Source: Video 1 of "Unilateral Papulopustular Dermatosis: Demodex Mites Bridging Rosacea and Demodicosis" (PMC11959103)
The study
The authors describe a 68-year-old woman with a six-month itchy, red rash with papules and pustules on the right cheek only, and occasional use of steroid-containing creams. The diagnoses considered were demodicosis (overgrowth of Demodex, mites that normally live in human hair follicles), bacterial folliculitis, contact dermatitis and Malassezia folliculitis.

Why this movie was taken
A standardized skin surface biopsy, which samples the skin surface and follicle contents, was taken from the rash and examined by light microscopy at 100x magnification. The movie shows one field, a single panel, which the paper says includes a follicular unit. No stain or fluorescent marker is mentioned, so colours should not be read as reporting a molecule. Frame interval, duration and scale are not given, and no clock or scale bar is visible in the frames supplied. The paper's threshold for demodicosis is at least 5 mites/cm².

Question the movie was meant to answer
Does the material from the affected skin contain Demodex mites and, if so, how many are in the field, where are they, and do they move?

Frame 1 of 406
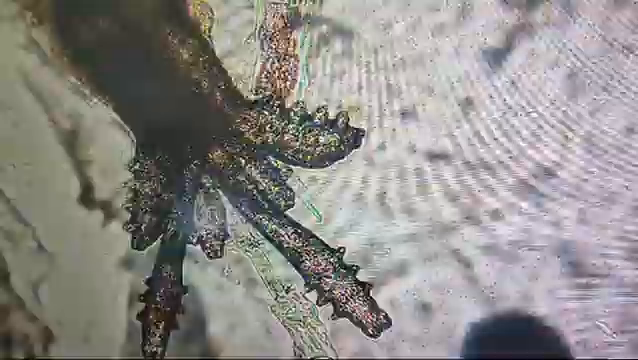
This is the content of a facial hair follicle, lifted out with its mites. The dark mass is probably a plug of compacted keratin and sebum, too thick to transmit much light, and at least five Demodex appear to radiate from one end. Each adult has a mouthpart-bearing head, a short trunk with four pairs of stubby legs, and a long tapering abdomen. The two clearest mites show paired leg stubs near their free ends while their slimmer hind bodies run back into the plug, so their heads point outward. Others show only short, knobbly front ends.

Demodex usually live head-down in the follicle, feeding on epithelial cells and sebum. If this end of the plug was the deep one, the mites have kept that posture, but the frame cannot establish that. The pale, flattened tube between them could be shed cuticle or keratin debris, and the speckled column above could be a hair or another mite's body.

Low numbers are normal on adult skin, so crowding matters more than presence. This cluster suggests a heavy local load, possibly favoured by steroid creams, though one field without a scale gives no mites/cm². A still frame also cannot show whether they are alive; the coming frames test for leg or body movement.

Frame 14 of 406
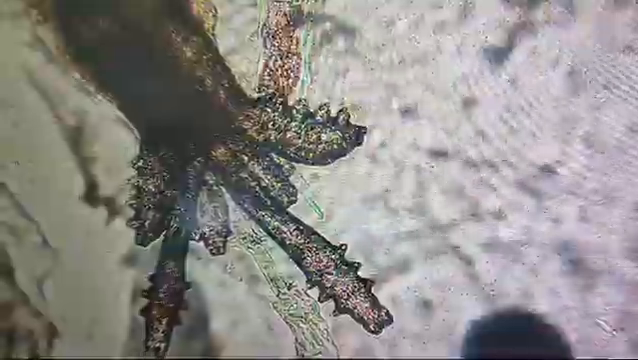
The mites stay anchored in the follicular plug, with no clear locomotion yet. They keep the same spacing and angles to one another, and the slight shift they share with the plug is passive movement of the specimen or camera. On the clearest mite, the one angled away from the plug, the leg stubs hold the same positions along the trunk, with no visible stepping.

The mite at the lower edge is the one possible exception: its front end looks narrower and slightly bent by the end. That could be a small flexion or legs drawn in, but the shared shift also brings more of its tip into view, so I would not call it movement.

Stillness here says little about viability. Demodex crawls at only about 8–16 mm/h in other work, and avoids light. If this is ordinary-rate video, under a second has passed, enough for only a few micrometres of crawling at most.

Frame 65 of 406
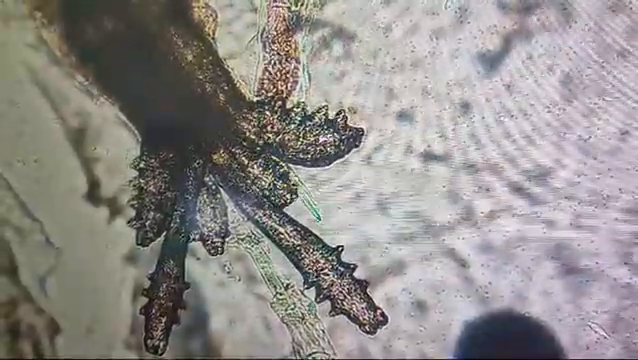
The partly hidden mite is pushing its front end out of the follicular plug. At frame 14 a clear gap separates it from the thin fibre beside it, and by frame 65 its front has reached the fibre, an advance of up to about a quarter of a neighbouring mite's body width. The plug, the fibre and the pale tube keep their places relative to one another, so the advance is not the shared drift of the view. Its neighbour, the mite against the side of the plug, may also be starting to move: its foremost leg stub tips forward slightly after about frame 50.

The two long-bodied mites keep their leg stubs in the same order and spacing. The lower-edge mite shows a blunt front end instead of a narrow, bent one, but that mite sits at the limit of the view, so framing and focus explain it.

The clearer view suggests six front ends, one more than my earlier minimum. The smallest and palest, in the middle, could be an immature mite or one mostly hidden by the plug. So many mites at one follicular opening support heavy local crowding. Their hind bodies are probably wedged in keratin and sebum, which would let a live mite flex its front without crawling away.

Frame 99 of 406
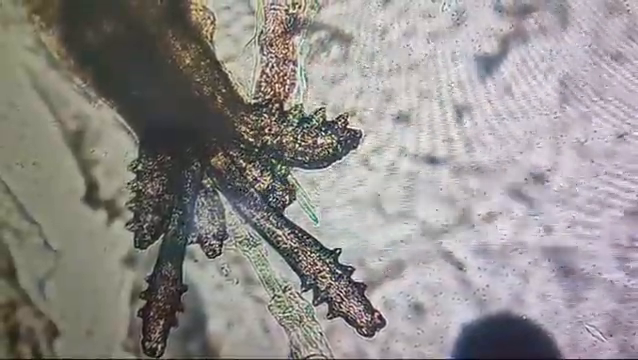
The mite lying against the side of the plug tilts its foremost leg stub forward, from nearly upright to leaning over its head, mostly by about frame 80. Since about frame 50 the gap to the leg behind has widened by about a third, while that second leg and the plug have kept their places. Only one leg changes, so drift or focus does not explain it, and it is the clearest sign so far of a live mite working its muscles. In other work, a Demodex that moves its legs or mouthparts is counted as alive even when it stays in one place (PMC8166727).

The partly hidden mite keeps the ground it gained beside the thin fibre, and its front takes on a more notched outline, which could be a leg or a fold of the trunk coming into view.

The two long-bodied mites keep their leg stubs in the same order, and the small drift they share with the plug and debris is passive. The lower-edge mite has kept its blunt front end, so its earlier narrow, bent look was probably due to framing or focus. The abdomens are probably still held by keratin and sebum, which would let legs move without carrying the mites forward.

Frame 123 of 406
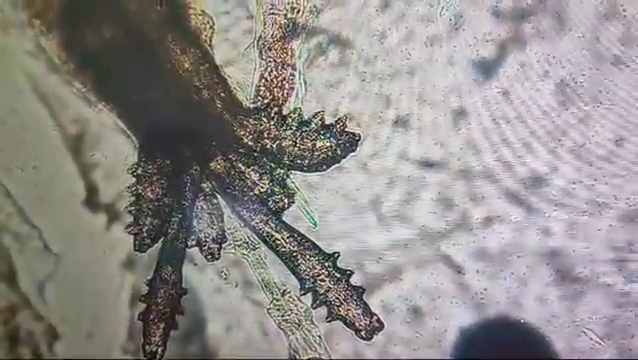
The mites pause over this interval: none makes a new movement beyond the wobble of the view. All stay lodged in the follicular plug, and the leg stubs of the best-exposed mite keep their order and spacing while its whole body shifts with the plug, a passive movement.

The mite against the side of the plug holds its foremost stub in the forward-leaning posture it reached in the last interval, neither returning it nor stroking again. A posture that lasts through these small changes in sharpness is better explained by a leg that really moved than by focus. The partly hidden mite likewise keeps its front end against the fibre.

The lower-edge mite's tip again looks narrower as it slides toward the edge of the view, which supports framing rather than bending as the cause.

Movement in this cluster therefore seems slow and intermittent. Keratin and sebum around the hind bodies may restrain the mites, and the ones that have not moved could be dead, quiescent or held fast. The evidence for a crowded follicle is unchanged.

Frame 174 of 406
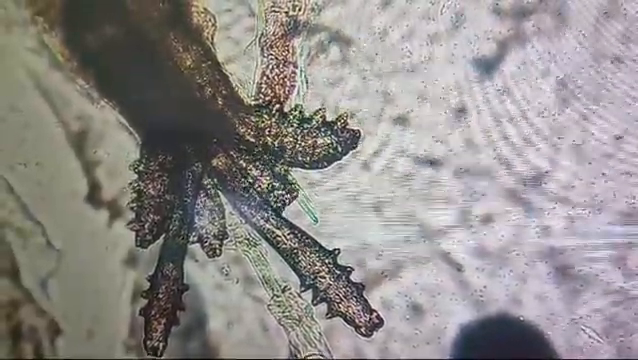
The partly hidden mite moves again, bulging farther across the base of the thin fibre. Most of the advance comes in the second half of the interval, and the bulge is still there at the end, about a fifth of a neighbouring mite's body width beyond where its edge stood at frame 123. The fibre tip and the plug hold still relative to each other to within a small fraction of that, so this is a change in the mite's own position or shape. It is probably a trunk or leg movement by a mite whose abdomen is held by keratin and sebum, although pressure from the settling specimen could add to a slow push of this kind.

No mite crawls: all stay lodged in the follicular plug. The two long-bodied mites keep their leg stubs in the same order, and the small shift they share with the plug and loose debris is passive. The mite against the side of the plug still holds its foremost leg stub leaning forward, with no new stroke.

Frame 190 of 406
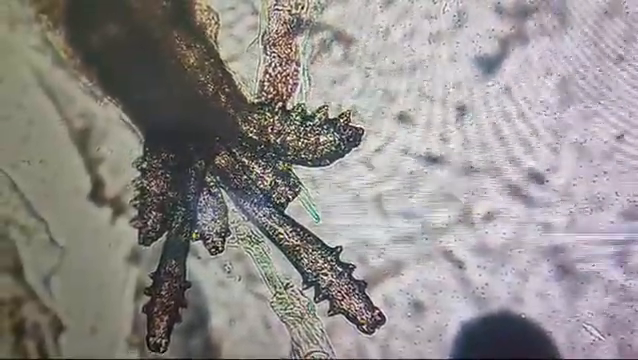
The partly hidden mite keeps the ground it has gained and edges a little farther over the fibre, by about a tenth of a neighbouring mite's body width. It does not draw back, so the bulge of the last interval is a lasting change of position rather than a flicker of focus.

The other mites make no clear movement of their own. The cluster shifts slightly together with the plug and the thin fibre, which is passive. The mite against the side of the plug carries its foremost leg stub at the same angle to its head, and the best-exposed mite keeps its leg stubs in order, with no stroke in either.

The lower-edge mite shows its blunt head end again as the shift brings its tip fully into view, which further favours framing over bending. Its hind body, like the others', is probably held by keratin and sebum, so its stillness over this short interval does not tell a live mite from a dead one.

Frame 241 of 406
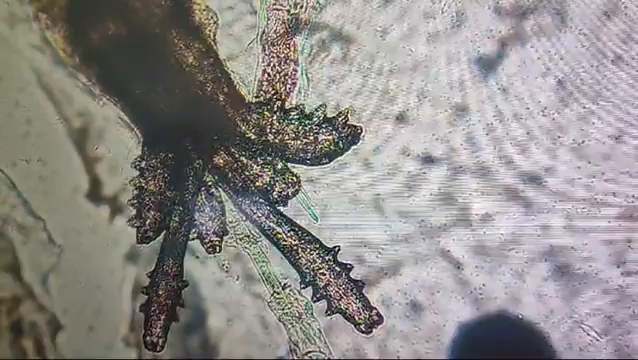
The mite against the side of the plug makes a leg stroke. Its third leg stub from the head, the one overlapping the clear edge of the speckled column, folds down against the body soon after the interval begins, is down by about frame 210, stays low, and is rising again by frame 241. The two legs in front of it and the column behind it keep their outlines throughout, so a focus change or drift cannot account for it. A leg drawn in and put out again by itself is good evidence that this mite is alive.

The partly hidden mite changes too. Its squarish front becomes a rounder lobe beside the fibre, and from about frame 210 a small stub, probably a leg that had been tucked under, begins to show at its lower edge. Together with its continued advance, this looks like a mite working its front end free while its abdomen stays held in keratin and sebum.

The two long-bodied mites keep the spacing of their leg stubs, and the shift they share with the plug is passive, so activity differs between mites. The rippling in the surrounding medium is a screen-line pattern, not flow stirred by mites.

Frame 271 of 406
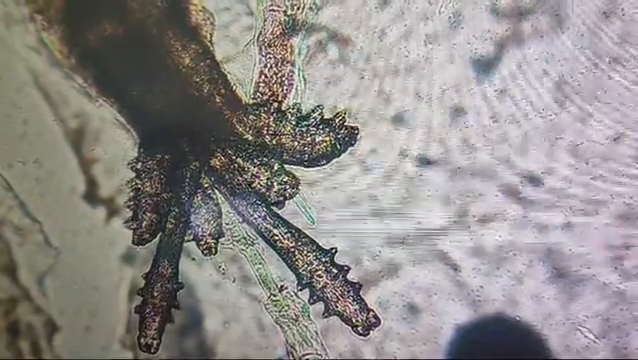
The mite against the side of the plug finishes putting its third leg stub back out, completing the fold-and-return begun in the last interval, and then holds it extended. Its foremost stub keeps its forward-leaning posture.

The partly hidden mite gains a little more ground across the base of the fibre. The stub at its lower edge now stands out as a separate knob, probably a leg freed as the trunk advances, so its front looks larger and more complex rather than merging back into a blunt outline.

The lower-edge mite swings slightly, away from the middle of the cluster, by about a tenth of its own width. The shift is greater toward the head than farther back, so the body turns about its held hind end. The mite beside it stays put. The movement is small and could be passive.

The best-exposed mite keeps its leg stubs in order and only drifts with the debris around it. At least the mites beside the plug are probably alive, pinned by their abdomens rather than inactive, and about six still share this follicular unit.

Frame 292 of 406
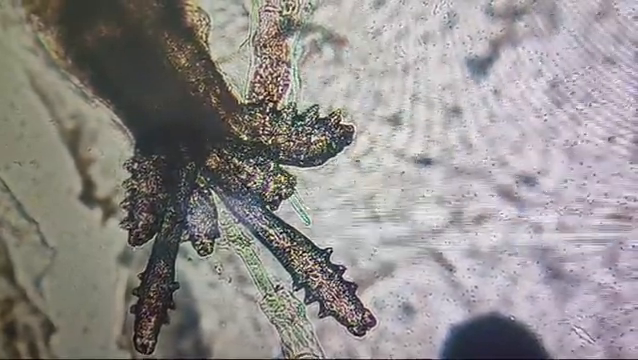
The mites are nearly still again. All six front ends stay lodged at the follicular plug, and their small sideways shift is shared with the loose debris, so it is passive. The best-exposed mite keeps its leg stubs evenly spaced and its mouthpart-bearing head at the same angle. The mite against the side of the plug holds its foremost stub leaning forward and keeps the third stub extended. The partly hidden mite stays advanced over the base of the fibre, with the small stub still showing at its lower edge.

Holding these new positions fits pauses between slow movements rather than death, at least for the mites that moved earlier. Keratin and sebum could hold the abdomens and prevent crawling. The two long-bodied mites have their legs clear of the plug and still have not made a visible stroke, so they could be inactive, or move too slightly or too rarely to catch here.

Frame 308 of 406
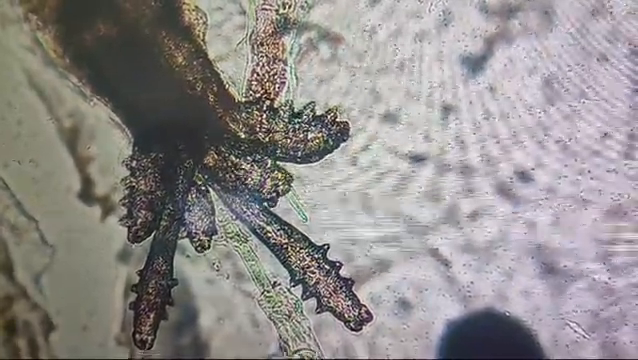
The mites show no clear movement of their own over this interval; the cluster, plug and nearby debris shift together by a small amount, which is passive. The best-exposed mite keeps its leg stubs at the same spacing and its head at the same angle. The specks lying just beyond that head keep their places relative to it, so no leg stroke is visibly stirring them. The mite against the side of the plug holds its foremost stub leaning forward, and the partly hidden mite keeps its rounded front over the fibre with the small stub below it.

Standardized skin surface biopsy usually lifts follicle contents with cyanoacrylate glue and adds oil before viewing (PMC11399466, PMC12028426). If that was done here, a film of glue could be holding some legs and bodies, such as those of the long mites, while the two mites beside the plug have stayed free enough to move. Stillness of one mite therefore says little about whether it was alive on the skin, while six front ends at one follicular unit still indicate local crowding.

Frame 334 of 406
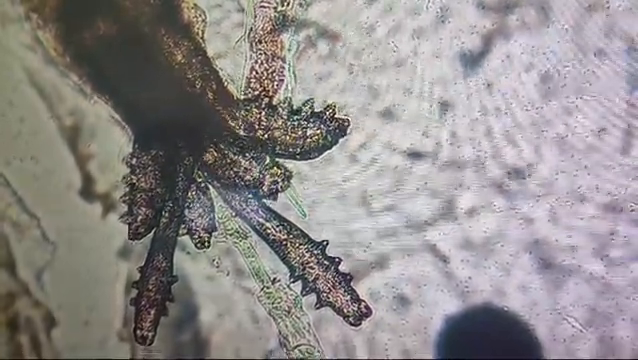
The partly hidden mite seems to draw up the small stub at its lower edge. The stub hung clear of the body at the start and lies closer to it by frame 334, while the rounded front stays over the base of the fibre. This is probably a small leg movement by a mite whose abdomen is held in keratin and sebum, although it is slight and some of the change could come from sharpness.

Its neighbour against the side of the plug has not made another leg stroke: the foremost stub keeps its angle, and its clearer separation from the head is no more than a small tilt of the head end could give.

The two long-bodied mites keep the spacing of their leg stubs and the angle of their heads, and their slight displacement is shared with the plug and debris, so it is passive. The cluster therefore still shows movement in the mites beside the plug and little or none in the long ones, with no mite crawling.

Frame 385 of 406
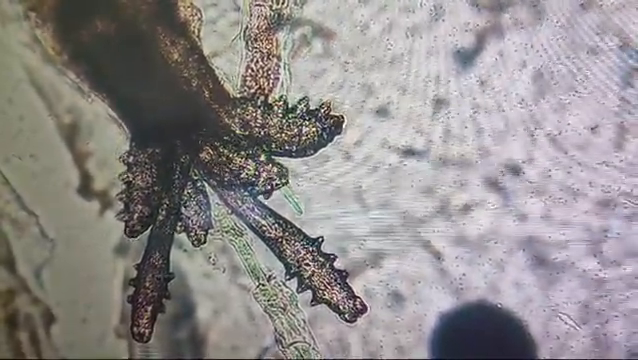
The partly hidden mite lets its lower stub hang clear again. The stub lies close to the body early in the interval and from about frame 360 stands out as a narrow, separate knob, so it has been drawn up and put out once, as a leg would be. The movement is small and sharpness varies, so this cycle alone would be weak evidence, but it agrees with the advance of the same mite's front over the fibre.

The mite against the side of the plug holds its foremost stub leaning forward, with no new stroke. The two long-bodied mites keep their leg-stub spacing, and the small shift of the cluster is shared with the fibre and debris, so it is passive.

With the movie nearly over, the mites beside the plug are probably alive and restrained by their abdomens, while the others may be dead, quiescent or held by keratin, sebum or possibly mounting glue. Six front ends remain at one follicular unit, fitting local overgrowth without giving a density.

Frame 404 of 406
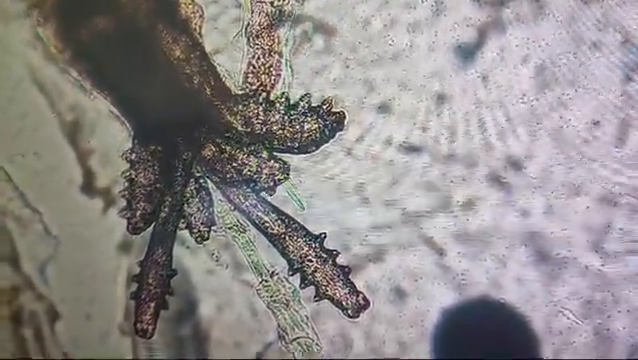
The mites end the movie still lodged by their hind bodies in the follicular plug, and none has crawled away. The best-exposed mite keeps its leg stubs in order and its head at the same angle, and its slight shift is shared with the plug and debris, so it is passive. The mite against the side of the plug holds its foremost stub leaning forward, the posture it took up earlier. The partly hidden mite keeps its front over the base of the fibre, perhaps drawn back slightly at its lower side, with the stub still hanging below.

By now that mite's front stands farther out of the plug than at the start by more than half a neighbouring mite's body width at its upper edge. With the leg movements of the mite beside it, this makes it likely that at least these two were alive.

The affected follicle therefore contains at least six Demodex clustered at one end of its plug. The stillness of the rest leaves their viability open, because keratin, sebum or mounting glue could restrain them. The crowding fits local overgrowth, but without a scale this field cannot test the 5 mites/cm² threshold.

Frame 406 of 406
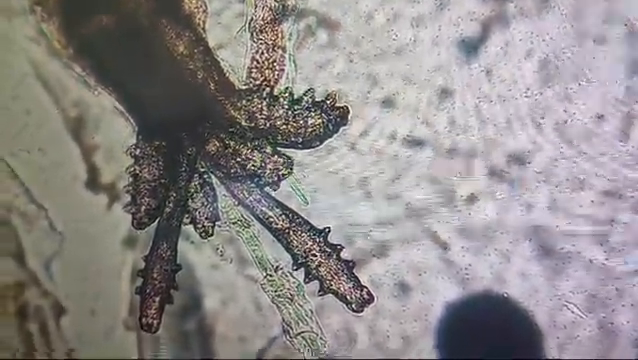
The mites made no movement of their own in these last frames. The whole cluster was displaced in both of the final frame steps, but the plug, the thin fibre, the pale debris and the loose specks moved the same way by about the same amount, so the specimen or camera moved and the mites were carried along. The best-exposed mite kept its leg stubs in order and its head at the same angle. The mite against the side of the plug still held its foremost stub leaning forward, and the partly hidden mite kept its outline over the base of the fibre.

So short an interval adds nothing on viability, because a live Demodex would crawl almost no distance in it, especially if keratin, sebum or mounting glue held its body. The conclusion stands: at least six mites share one follicular unit, which fits local overgrowth without giving a density, and at least the two mites beside the plug moved earlier in the movie.

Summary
The movie samples the content of one facial follicular unit, where *Demodex* mites are packed into a plug that is probably keratin and sebum. In other work, *D. folliculorum* lies head-down in the follicle, gripping with four pairs of stubby legs and feeding on epithelial cells and sebum. Here at least six front ends, recognisable from frame 1 in hindsight and clearer by frame 65, fan out from one end of the plug, with the hind bodies running back into it.

No mite crawls or pulls free through frame 406, but at least two move in place. The whole view drifts and shrinks by about 7%; once that is allowed for, the plug, fibre and debris stay fixed while these mites do not. The partly hidden mite works its front end out over the thin fibre, in steps from frame 14 to about 271, by more than half a neighbouring mite's body width, and a leg-like stub appears at its lower edge from about frame 210. The mite against the side of the plug tilts its foremost leg forward between about frames 50 and 90, then folds its third leg down between about 190 and 210 and puts it back out by about 246. It also bends slowly toward its leg-bearing side. The lower-edge mite swings slightly around frames 241 to 271, and the best-exposed long mite makes no leg stroke. Real times are unknown.

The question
*Demodex* are clearly present: frames 1, 123, 241, 334 and 406 all show leg-bearing trunks and tapering abdomens. I count at least six, all at one end of a single follicular plug, with none identifiable free in the surrounding field. More could be hidden inside the plug.

They do move, slowly and in place. The fold and return of a single leg, with its neighbours still, is the strongest evidence that at least one mite is alive; in other work, mites that move only their legs or mouthparts are counted as alive (PMC8166727). The hidden mite's advance supports this, although settling of the specimen could add to it. Stillness of the others does not show death, because keratin, sebum or possibly mounting glue could hold live mites.

The crowding supports local overgrowth, but without a known area this field cannot test the 5 mites/cm² threshold or exclude other diagnoses.

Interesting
1. The partly hidden mite may be trying to leave the plug. Its front advances over the fibre in steps and a leg-like stub comes free, while its abdomen stays held. Light, warmth or the mounting medium might drive this. That it changes position is fairly certain; that it is leaving is a guess. Longer, timed imaging at higher magnification, with killed mites as a control for settling, would test it.

2. The mites share an orientation, heads away from the plug. This may preserve their feeding posture, making this the plug's deep end. The orientation is fairly certain for the two long mites; the depth is a guess. Marking the skin-facing side, or sectioning a follicle biopsy, would test it.

3. The cluster may mix life stages. Two mites have long, slender bodies, while the small middle one could be immature or mostly buried. Breeding within the follicle would be one explanation. Confidence is low. Clearing the plug, measuring the bodies, counting leg pairs (larvae have three; PMC12028426) and searching for eggs would test this, and DNA typing would identify the species.

